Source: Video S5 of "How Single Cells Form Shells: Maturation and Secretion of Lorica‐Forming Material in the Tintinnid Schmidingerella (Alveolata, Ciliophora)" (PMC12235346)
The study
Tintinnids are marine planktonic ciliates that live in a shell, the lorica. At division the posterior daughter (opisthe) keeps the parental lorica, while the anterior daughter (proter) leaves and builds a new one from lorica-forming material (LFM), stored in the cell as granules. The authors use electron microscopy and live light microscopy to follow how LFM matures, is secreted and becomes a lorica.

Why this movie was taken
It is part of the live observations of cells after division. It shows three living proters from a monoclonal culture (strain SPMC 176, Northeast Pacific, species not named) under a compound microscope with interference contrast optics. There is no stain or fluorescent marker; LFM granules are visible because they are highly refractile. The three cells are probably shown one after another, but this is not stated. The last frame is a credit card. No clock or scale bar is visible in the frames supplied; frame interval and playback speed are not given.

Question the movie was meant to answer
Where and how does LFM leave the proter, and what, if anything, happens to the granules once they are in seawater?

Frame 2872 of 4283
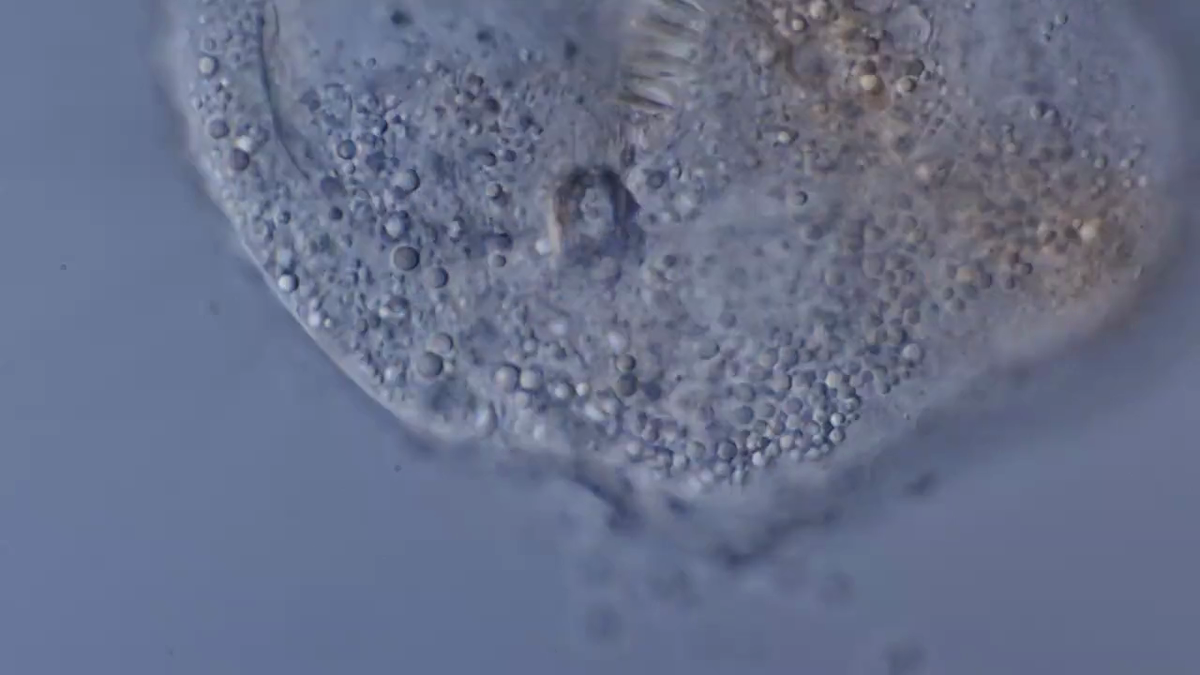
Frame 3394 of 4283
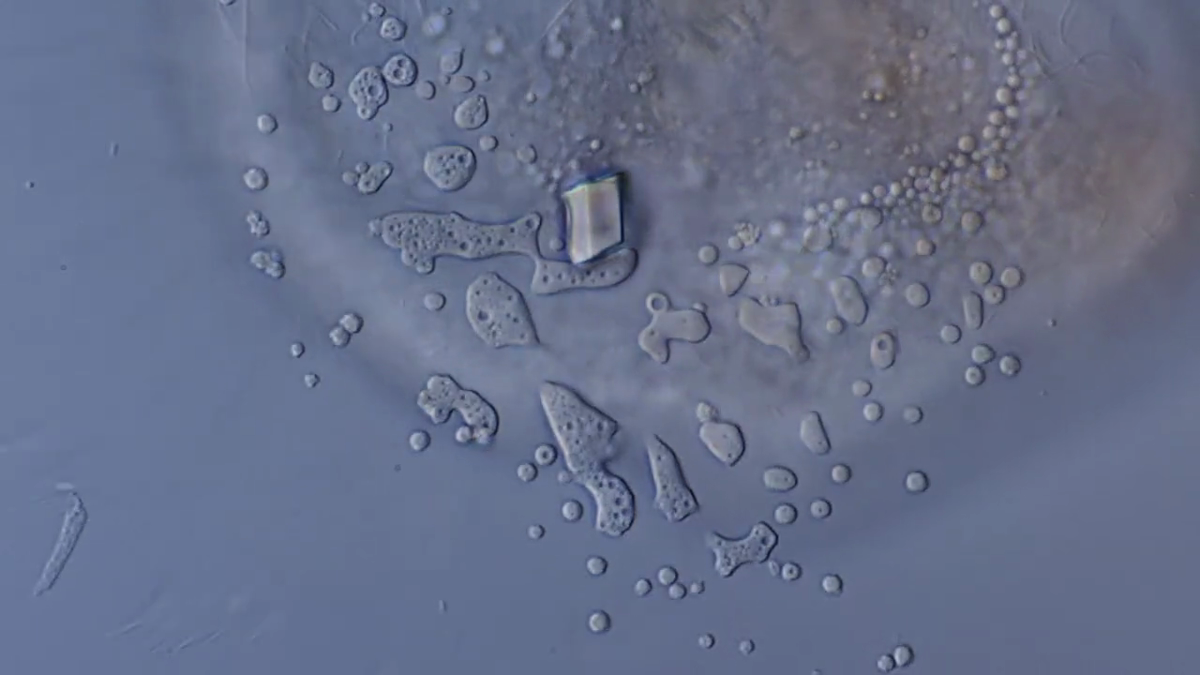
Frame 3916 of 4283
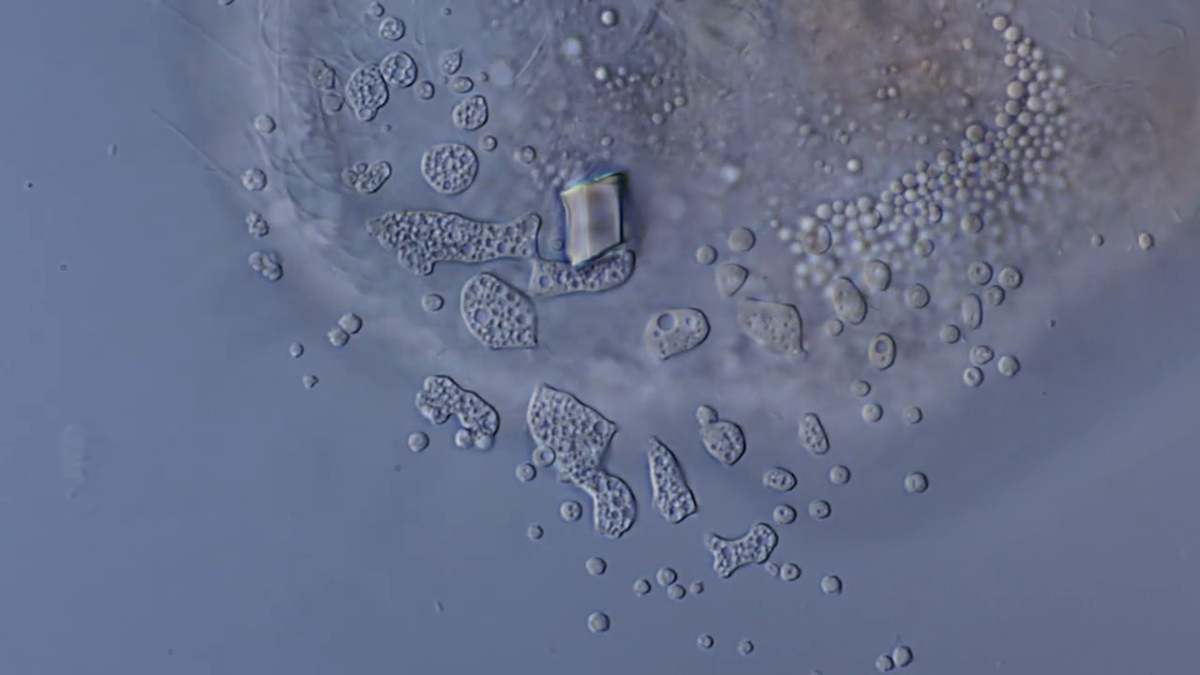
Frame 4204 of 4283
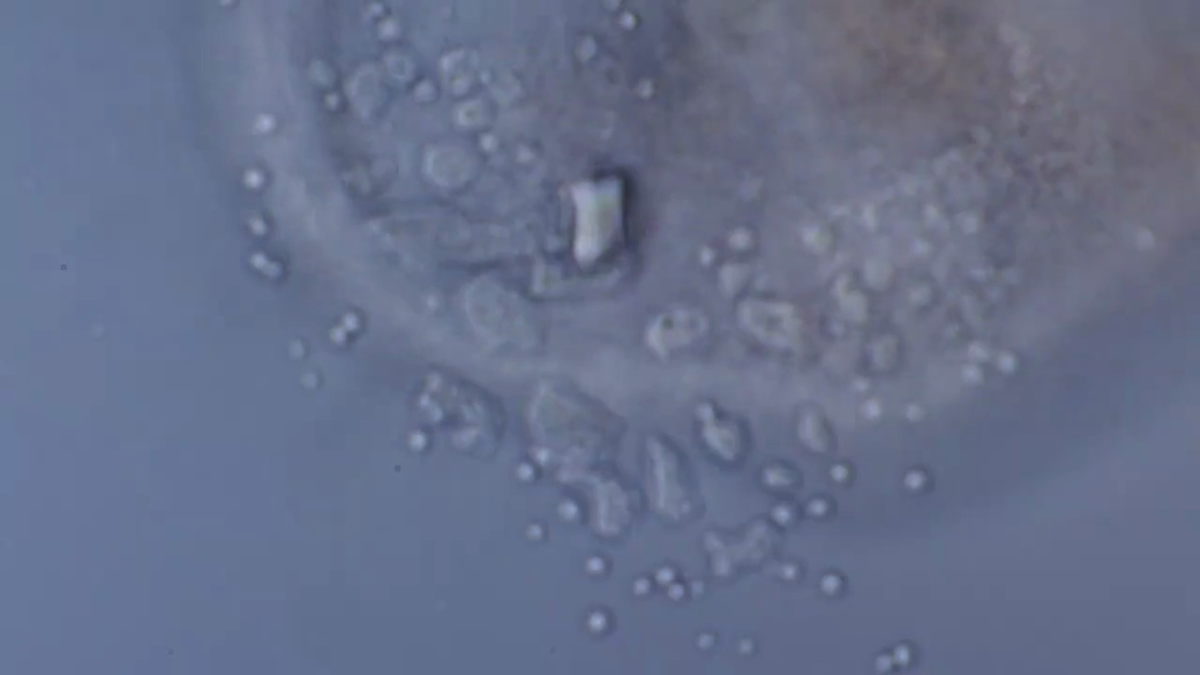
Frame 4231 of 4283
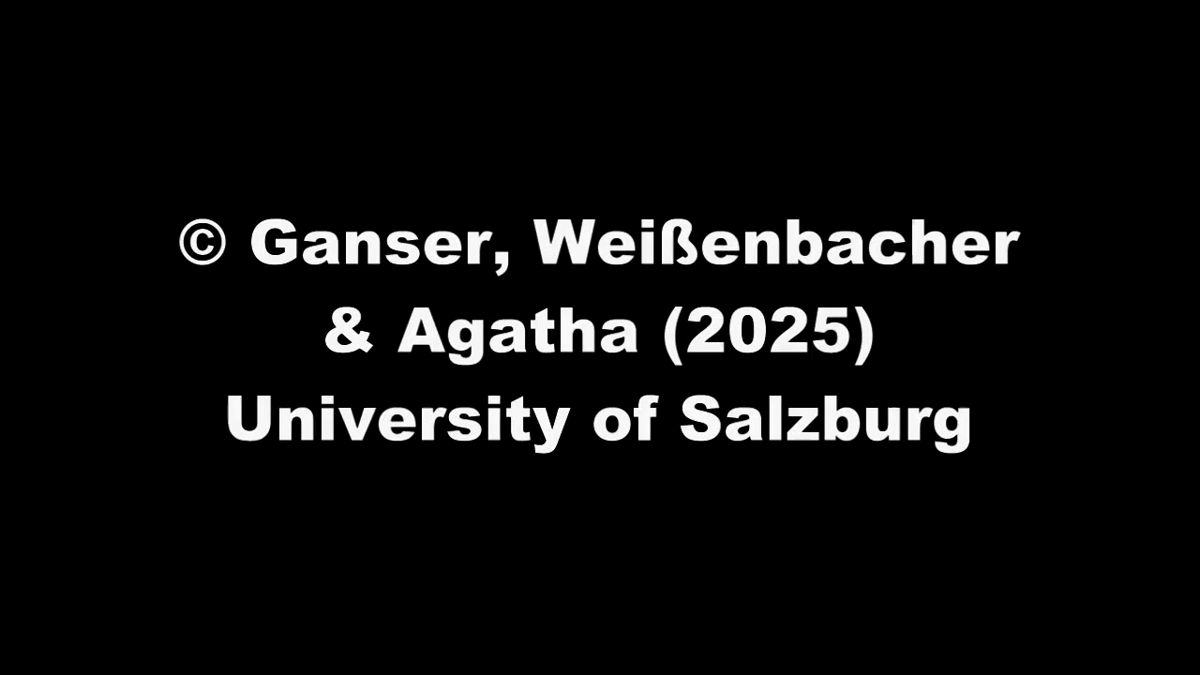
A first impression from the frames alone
Pitting spreads through LFM patches in sequence, from one end of a patch to the other and from patch to patch. Seen: at 3161 the far lobed end of the long patch is already full of pits, its neck toward the crystal has few, and the patch against the crystal and the large angular patches are nearly smooth. At 3394 the neck and angular patches have scattered pits. By 3874 nearly all large patches are densely and evenly pitted, and 3916 looks the same. Inference: patches follow one maturation programme, offset by the age of their material or its exposure to seawater, or pitting advances locally once nucleated. This may be the alveolar texture of the lorica wall forming without a wall or direct shaping by the cell. Swelling driven only by a uniform change in seawater would not readily explain the order.

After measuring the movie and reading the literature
Foam chambers fill secreted shell material unevenly
In one trapped tintinnid, all 14 measured blobs of shed shell material filled with tiny chambers over minutes, later in blobs nearer the cell's granule store, but without a consistent sweep from one end of a blob to the other, and the source paper already shows and draws this foaming.

When a tintinnid divides, the shell-less daughter secretes granules that must become a foamy wall. In the third cell of this movie, a daughter trapped on the slide leaves them on the glass, where they merge into patches. The first reader saw pits spreading through these patches in order.

Two tests the claim needs could not be run. Release times are unseen, because the glass plane is out of focus before about frame 3145, and neither other movie opened offered large fused patches. Everything below is one cell.

The pits are real. In 14 of 14 patches their density rose between frames 3153-3260 and 3855-3935, for example 15 to 30 per 1000 px in the long patch, with drift near one pixel. Late counts fall again in 10 patches, probably through focus and merging pits.

The order is only partly right. Within the long patch the lobed half led in 11 of 12 early frames, but modestly, with 3 individually significant and one reversed, and the lead is gone by 3777. The lower patch also began at its tail. Against a travelling front, the neck and crystal patch already had pits at 3153, the neck at one stage exceeded the middle, and new pits arose unusually near old ones in only 2 of 13 tests.

Between patches the offset is clear: ten reach a set density by 3401, R1 and R3 at 3593 and 3625, and two never sustain it. Onset is later nearer the cell's granule cluster (rho -0.80, n=14). The three patches seen merging are all late, but lie close to that cluster too. R3, which shows no merging, is just as late, and patches already merged at 46 s in Fig. 9 differ among themselves. Age since release or fusion therefore remains only an even bet; position could do the same. The mechanism is untested.

In Video S4 isolated granules also gain chambers, more in larger ones by eye, so a large fused mass is not required for a chamber to form.

The source paper already reports the biology. Figure 9 follows these same patches for 214 s with the pits drawn, showing the uneven start without comment. The text describes merging, then alveoli expanding into a foam like the finished wall, whose packed alveoli are shown in Fig. S12. The companion paper gives the at least 4.5-fold swelling. What is left is pit counts and a timing gradient in one stressed cell, with age and position confounded. It is ordinary and of low interest.

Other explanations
1. Position or exposure (nearness to the cell and granule cluster, confinement): about 0.35 as main cause. For: onset vs distance rho -0.80, n=14, still -0.61 in the 11 patches not seen merging; R3. Against: material near the cluster is also likely the most recently released (inference), so this is the same pattern age would give. 2. Patch size, thickness or granule type: about 0.12. Area alone does not predict onset (rho -0.37, p=0.20); in S4 larger granules form more chambers by eye. 3. Local front from a nucleated end: about 0.07. For: long-patch gradient, lower patch tail first, 2 of 13 proximity tests. Against: 11 of 13 tests, non-monotonic bins, early pits in the neck, and separate patches do not touch. 4. Focus artefact: about 0.03 for the rise; about 0.15 for the small within-patch gradient. Isolated granules served as a focus reference; no full through-focus series exists. 5. Uniform seawater change or stress: not excluded as a trigger (specimens cannot move freely), but alone does not give the offsets.

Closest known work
PMC12235346 (source, opened): nearest; same cell, same patches, same foaming, same link to wall alveoli. Left as new: only pit counts and the onset gradient towards the granule cluster (14 patches, 1 cell), unexplained. PMC11853588 (opened at passages): finished wall at least 4.5-fold larger in volume than intracellular LFM, read as swelling after secretion; no time course. Campbell 1926, 1927, Kofoid 1930, Laval-Peuto 1981 and Schweyer 1909 are known only through the source's citations, not opened. Four searches gave no closer paper on order of alveolus formation.

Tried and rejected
High-pass standard deviation as pit measure: dominated by few large pits and focus, thresholds crossed at the first frame; replaced by pit counts. Front test by new-to-old pit distance: 2 of 13 positive, rejected as general rule. 'Merging time sets onset': weakened by R3 and by the distance correlation. Onset versus true release time: not possible. S6 magnification too low.

